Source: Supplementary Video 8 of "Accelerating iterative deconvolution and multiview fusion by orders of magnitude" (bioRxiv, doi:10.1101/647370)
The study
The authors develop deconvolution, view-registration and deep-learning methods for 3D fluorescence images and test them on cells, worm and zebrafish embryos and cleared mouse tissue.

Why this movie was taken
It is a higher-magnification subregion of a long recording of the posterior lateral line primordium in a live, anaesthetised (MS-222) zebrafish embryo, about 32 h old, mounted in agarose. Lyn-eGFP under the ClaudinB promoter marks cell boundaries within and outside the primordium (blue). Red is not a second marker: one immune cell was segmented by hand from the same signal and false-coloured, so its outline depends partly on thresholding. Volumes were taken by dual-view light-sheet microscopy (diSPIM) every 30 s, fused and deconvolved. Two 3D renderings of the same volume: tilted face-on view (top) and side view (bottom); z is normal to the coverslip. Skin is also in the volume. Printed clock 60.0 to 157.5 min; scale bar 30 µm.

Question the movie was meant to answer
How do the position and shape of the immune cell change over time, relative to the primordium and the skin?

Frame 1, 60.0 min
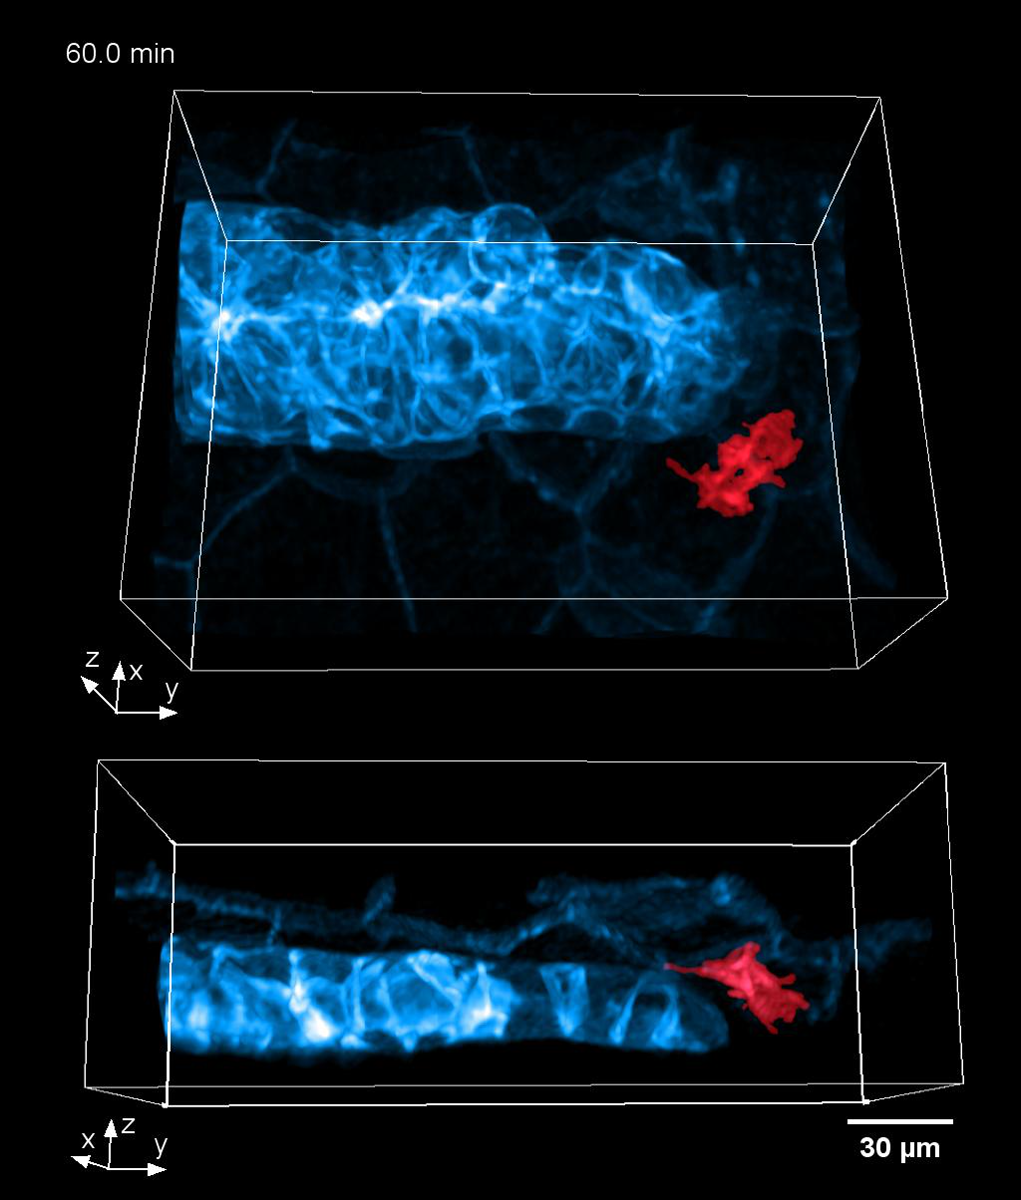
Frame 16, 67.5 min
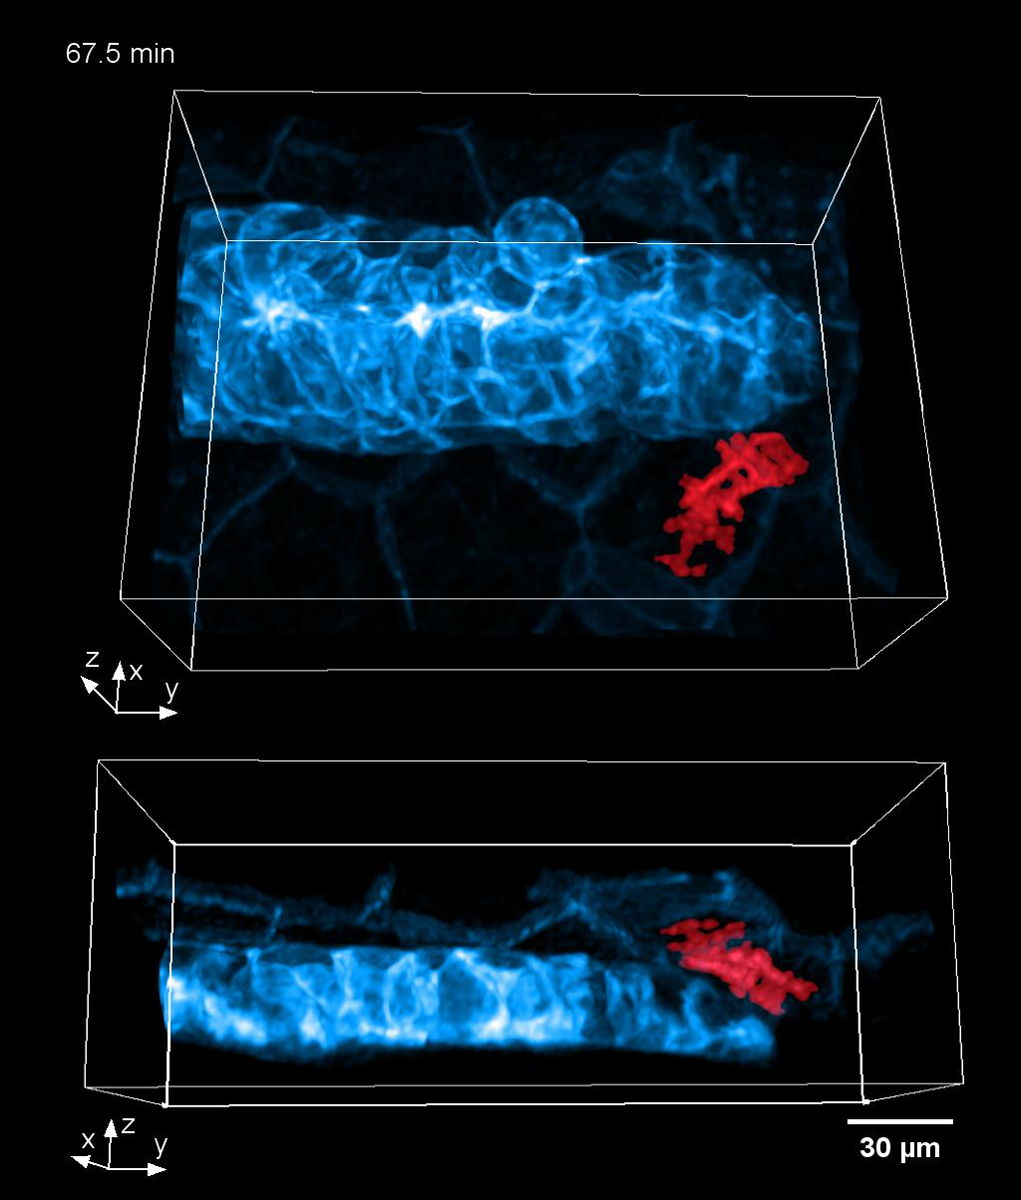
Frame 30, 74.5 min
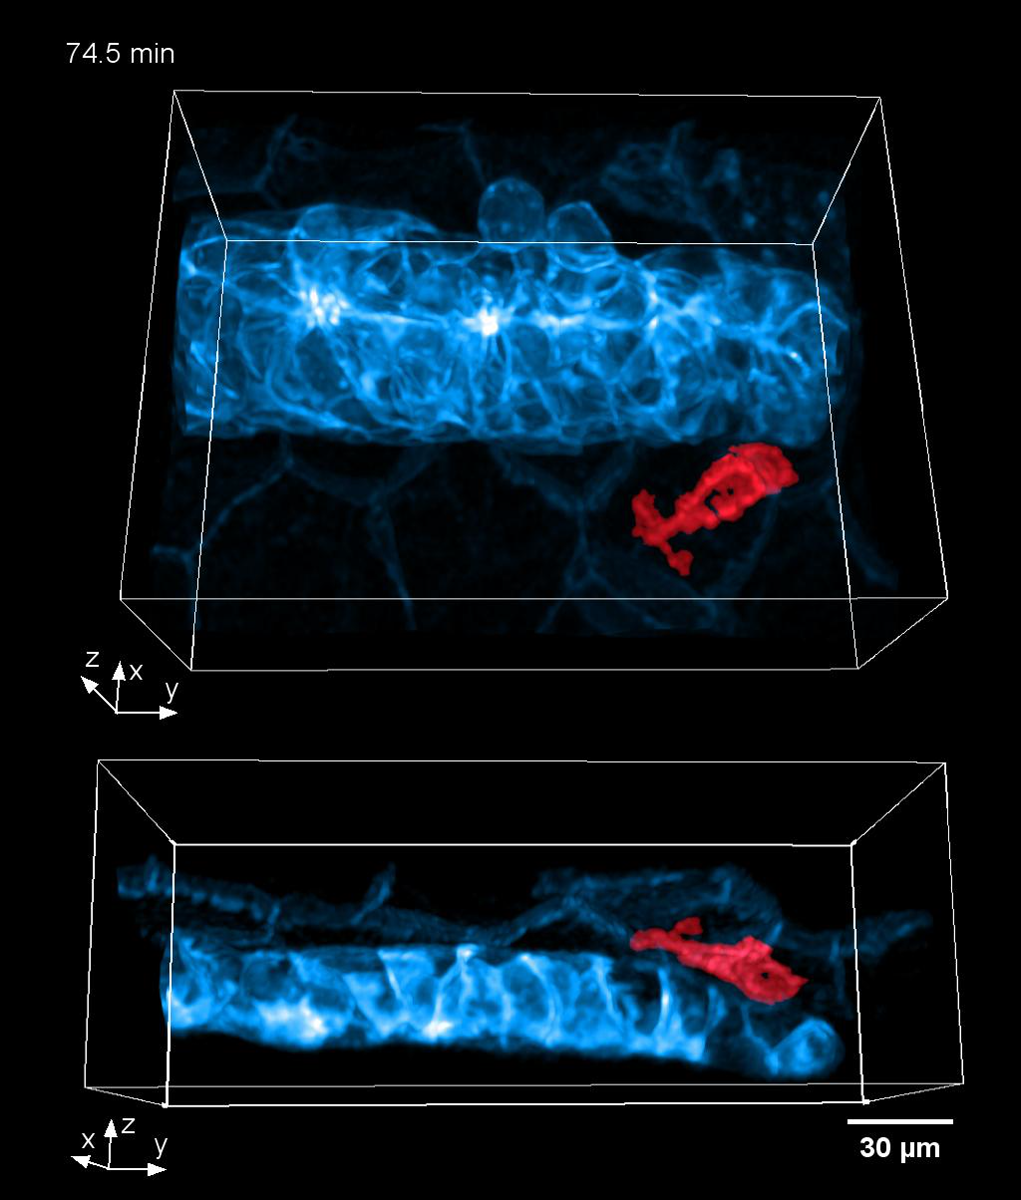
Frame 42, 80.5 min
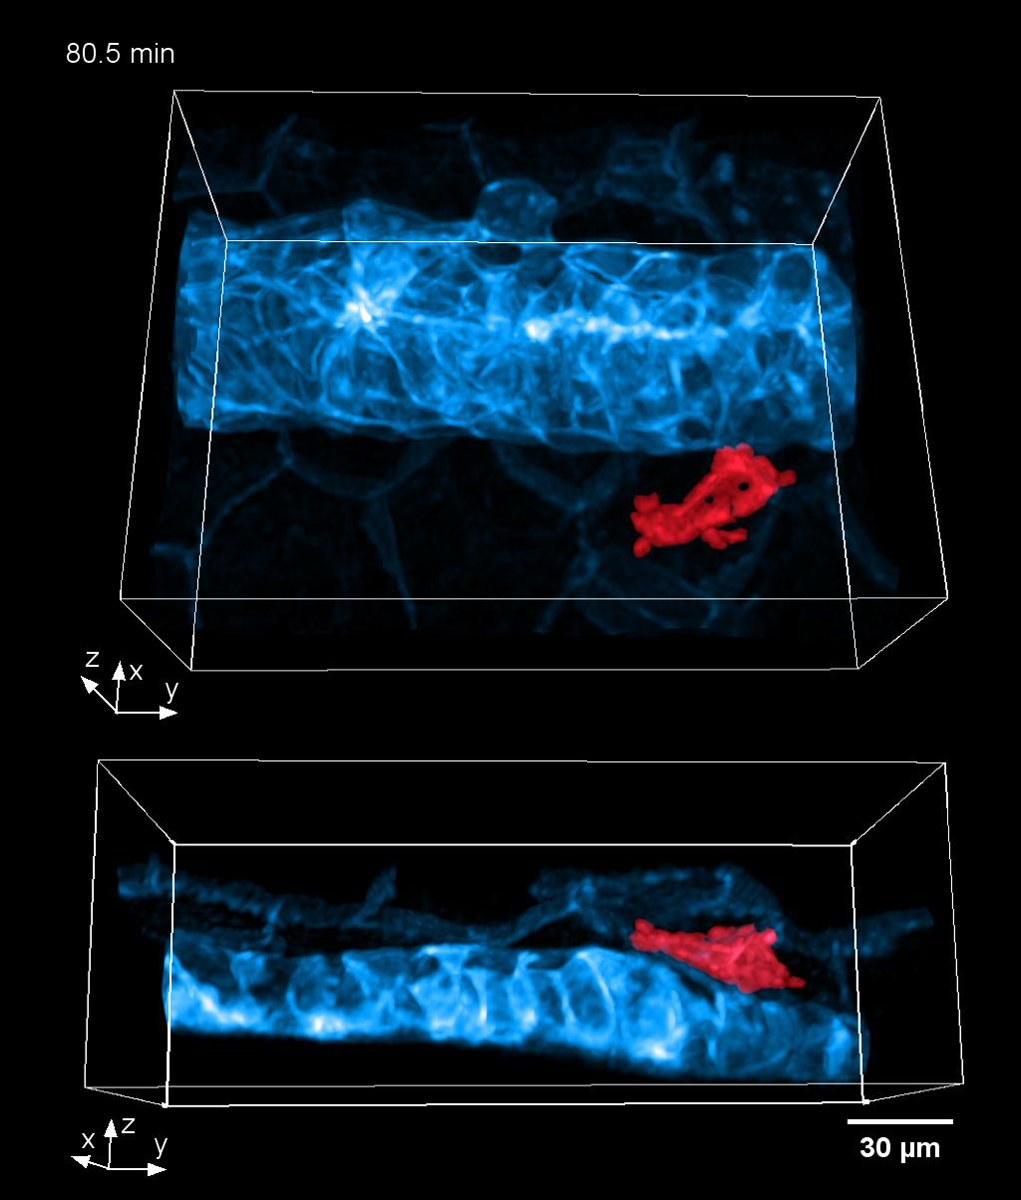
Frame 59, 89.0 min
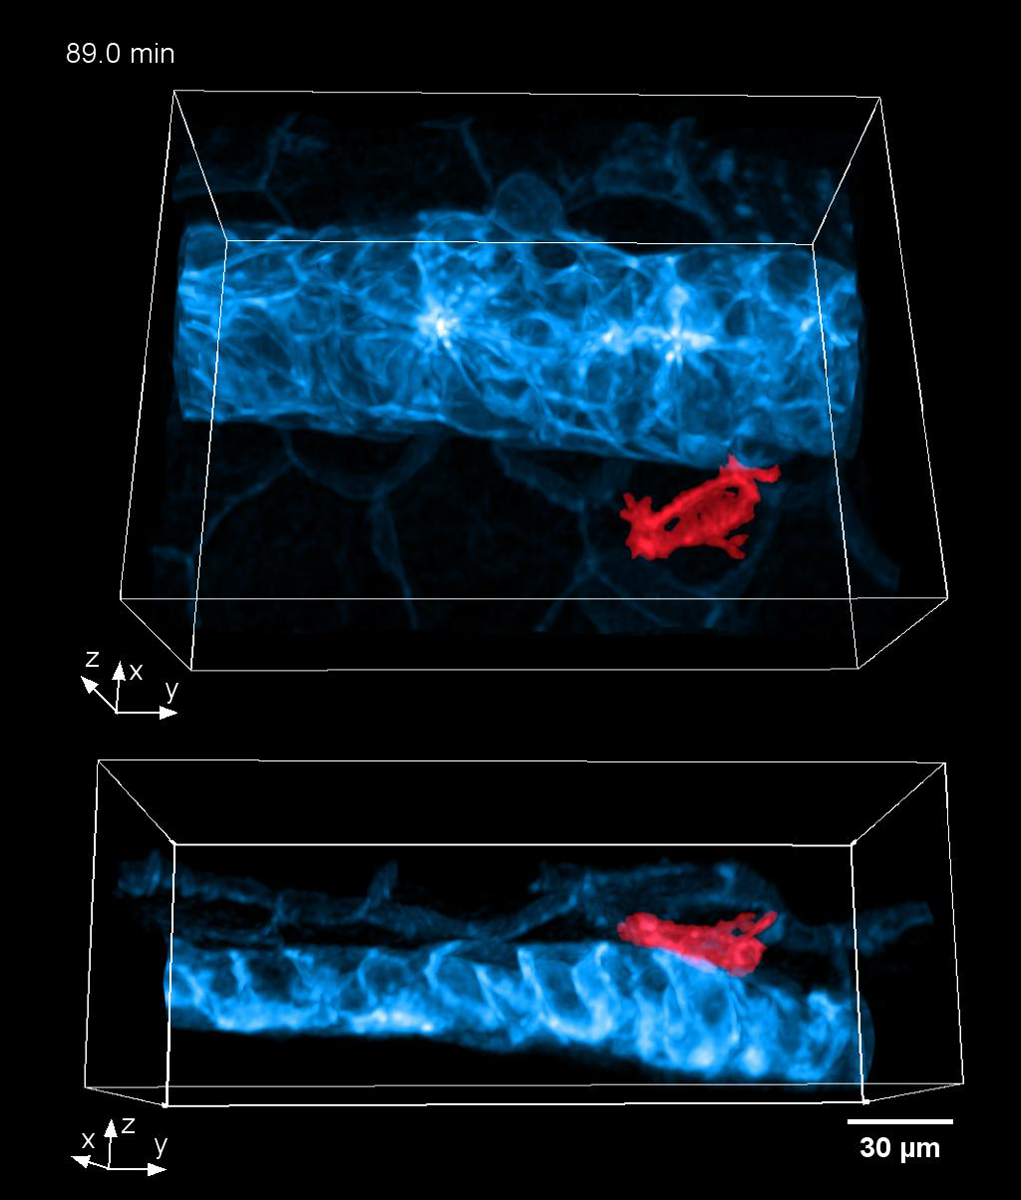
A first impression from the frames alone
A supposed immune cell carries enough ClaudinB-driven membrane signal to be segmented through the whole movie. Seen: the cell stays outlined for 97.5 min, and the background says the mask comes from the same Lyn-eGFP signal. Established: ClaudinB is an epithelial gene, so strong reporter signal in a macrophage or neutrophil is not expected. Inference: the reporter may be ectopically active, the cell may have taken up GFP-labelled epithelial membrane by engulfment or nibbling, or it may be an ectoderm-derived, myeloid-like cell (metaphocytes have been described in zebrafish epidermis). The protrusive behaviour cannot separate these. The false colour hides the native intensity, so the signal may also simply be weak.

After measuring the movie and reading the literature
"Immune" cell looks like a motile skin cell
In one embryo, one crawling cell labelled as immune is outlined by an epithelial membrane reporter and, followed past the end of the clip, stops crawling and rests as a smooth ring on a skin junction, which fits a motile epidermal precursor better than a leukocyte, although no identity marker was imaged.

What is missing comes first: no leukocyte, ionocyte or keratinocyte marker was imaged, so the identity of this cell is untested, and everything below concerns one cell in one embryo.

The first reader asked why a supposed immune cell should carry a reporter driven by an epithelial promoter. The clip cannot answer, because the cell is painted red after thresholding: the mask is present in 196 of 196 frames, but its brightness says nothing about GFP.

The unpainted signal is available elsewhere. Fig. 2n shows the cell in native Lyn-eGFP, with a hollow, mostly continuous membrane outline just under the skin at five of five times; at 159 min it hangs from a skin junction. In the parent recording, Video 7, the cell can be matched by surrounding skin corners. Its rim is about half to two thirds as bright as skin junctions at 115-126 min and near or above them later, when overlap with skin membrane inflates the value; at 214 min under half of the rim clears a raised background. So the label is real, moderate and membrane-like. This argues against engulfed fragments, but my puncta count failed its positive control and, at face value, went the other way.

The most telling evidence comes after the clip stops. The cell compacts beneath a small skin cell, extends across the junction between 180 and 225 min, and from about 240 min is a smooth lens over that junction, shifting about 3 um between 246 and 290 min. It then looks smaller as the field fades, so lasting integration is not shown. The earlier crawl is about 0.28 um/min on Video 7's scale; Video 8's bar disagrees about 2.3-fold. Of about six other compact labelled cells viewed by eye, none clearly repeated the crawl and settling.

I favour an epidermal-lineage cell (about 62%), plausibly an ionocyte precursor (35%). Ionocytes arise from epidermal stem cells, and basal skin cells have been filmed with this transgene moving into neuromasts to become ionocytes at 3 dpf (PMC11528218). A weakly labelled leukocyte stays possible (22%). A metaphocyte is less likely, being described later in life and as a fast mover.

The paper calls the cell immune, once a lymphocyte, without a marker in the passages read, and shows the native label without discussing it. What remains new is a possible misassignment and one candidate trajectory, earlier and in trunk skin. The reader's interpretation is partly supported: the puzzle is genuine and an ectodermal origin is favoured, but neither uptake nor a metaphocyte specifically. A double transgenic with leukocyte and foxi3a or dld reporters would settle it.

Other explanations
1. True macrophage or neutrophil with weak transgene expression (about 22%). For: authors' call; flat protrusive cell beneath the skin; tissue macrophages exist at this age; label dimmer than skin at 115-126 min. Against: slow, then settles over a junction. A leukocyte can also rest for an hour, so not excluded. Leaky expression of this line in leukocytes was not found in print but the search was limited.
2. Leukocyte that acquired GFP membrane (about 6%). Against: continuous hollow outline in single planes and signal kept for hours. My interior-puncta test failed its positive control (speckled skin cell 2.1-2.5 peaks/100 px; the cell 2.0-8.3), and taken at face value the numbers would favour puncta in the cell. Only Fig. 2n argues against uptake.
3. Metaphocyte (about 5%). For: epithelial genes such as cdh1, epcam, cldnh. Against: described later in life and as faster than skin macrophages.
4. Shed primordium cell or neural-crest derivative (about 5%). Already separate at 60 min and far dimmer than primordium.
5. Segmentation artefact: rejected for the cell itself, visible in unsegmented GFP; retained for fine mask spikes.

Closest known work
Nearest opened: PMC11528218 (passages): basal skin cells migrate into neuromasts and become ionocytes; cldnb:lyn-EGFP time-lapse at 3 dpf shows an invading pair; mature skin ionocytes are not motile. Same: reporter, epidermal origin, motile precursor. Differs: 3-5 dpf, paired cells, neuromast as target. It cites Peloggia et al. 2021, not opened. Left as new: one single cell, trunk skin, about 33-36 h old, ending over a skin junction.
PMC1810426 (opened) and PMC6459544 (opened): specification and scatter of ionocyte progenitors; no live crawling in passages read.
PMC7237208 (opened): metaphocytes with epithelial genes, later and faster.
PMC7688310 (opened): ClaudinB-labelled motile superficial primordium cells next to the skin; passages found do not describe this cell type.
PMC9285731 (abstract only): macrophages crawling along the lateral line.

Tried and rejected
Red intensity as reporter level: false colour. Interior peak count as uptake test: positive control failed. Axial projection of Video 7 for depth after 159 min: dominated by primordium, not used. Video 8 scale bar: disagrees with Video 7, not used for distances. Rim rise from 55 to 112 as increasing expression: confounded by overlap with skin membrane, shape and stage moves. Bright line dividing the lens at 242-265 min as a division into a pair: coincides with the existing skin junction, not claimed. Compact labelled cells as repeats: viewed by eye only, not counted in favour.

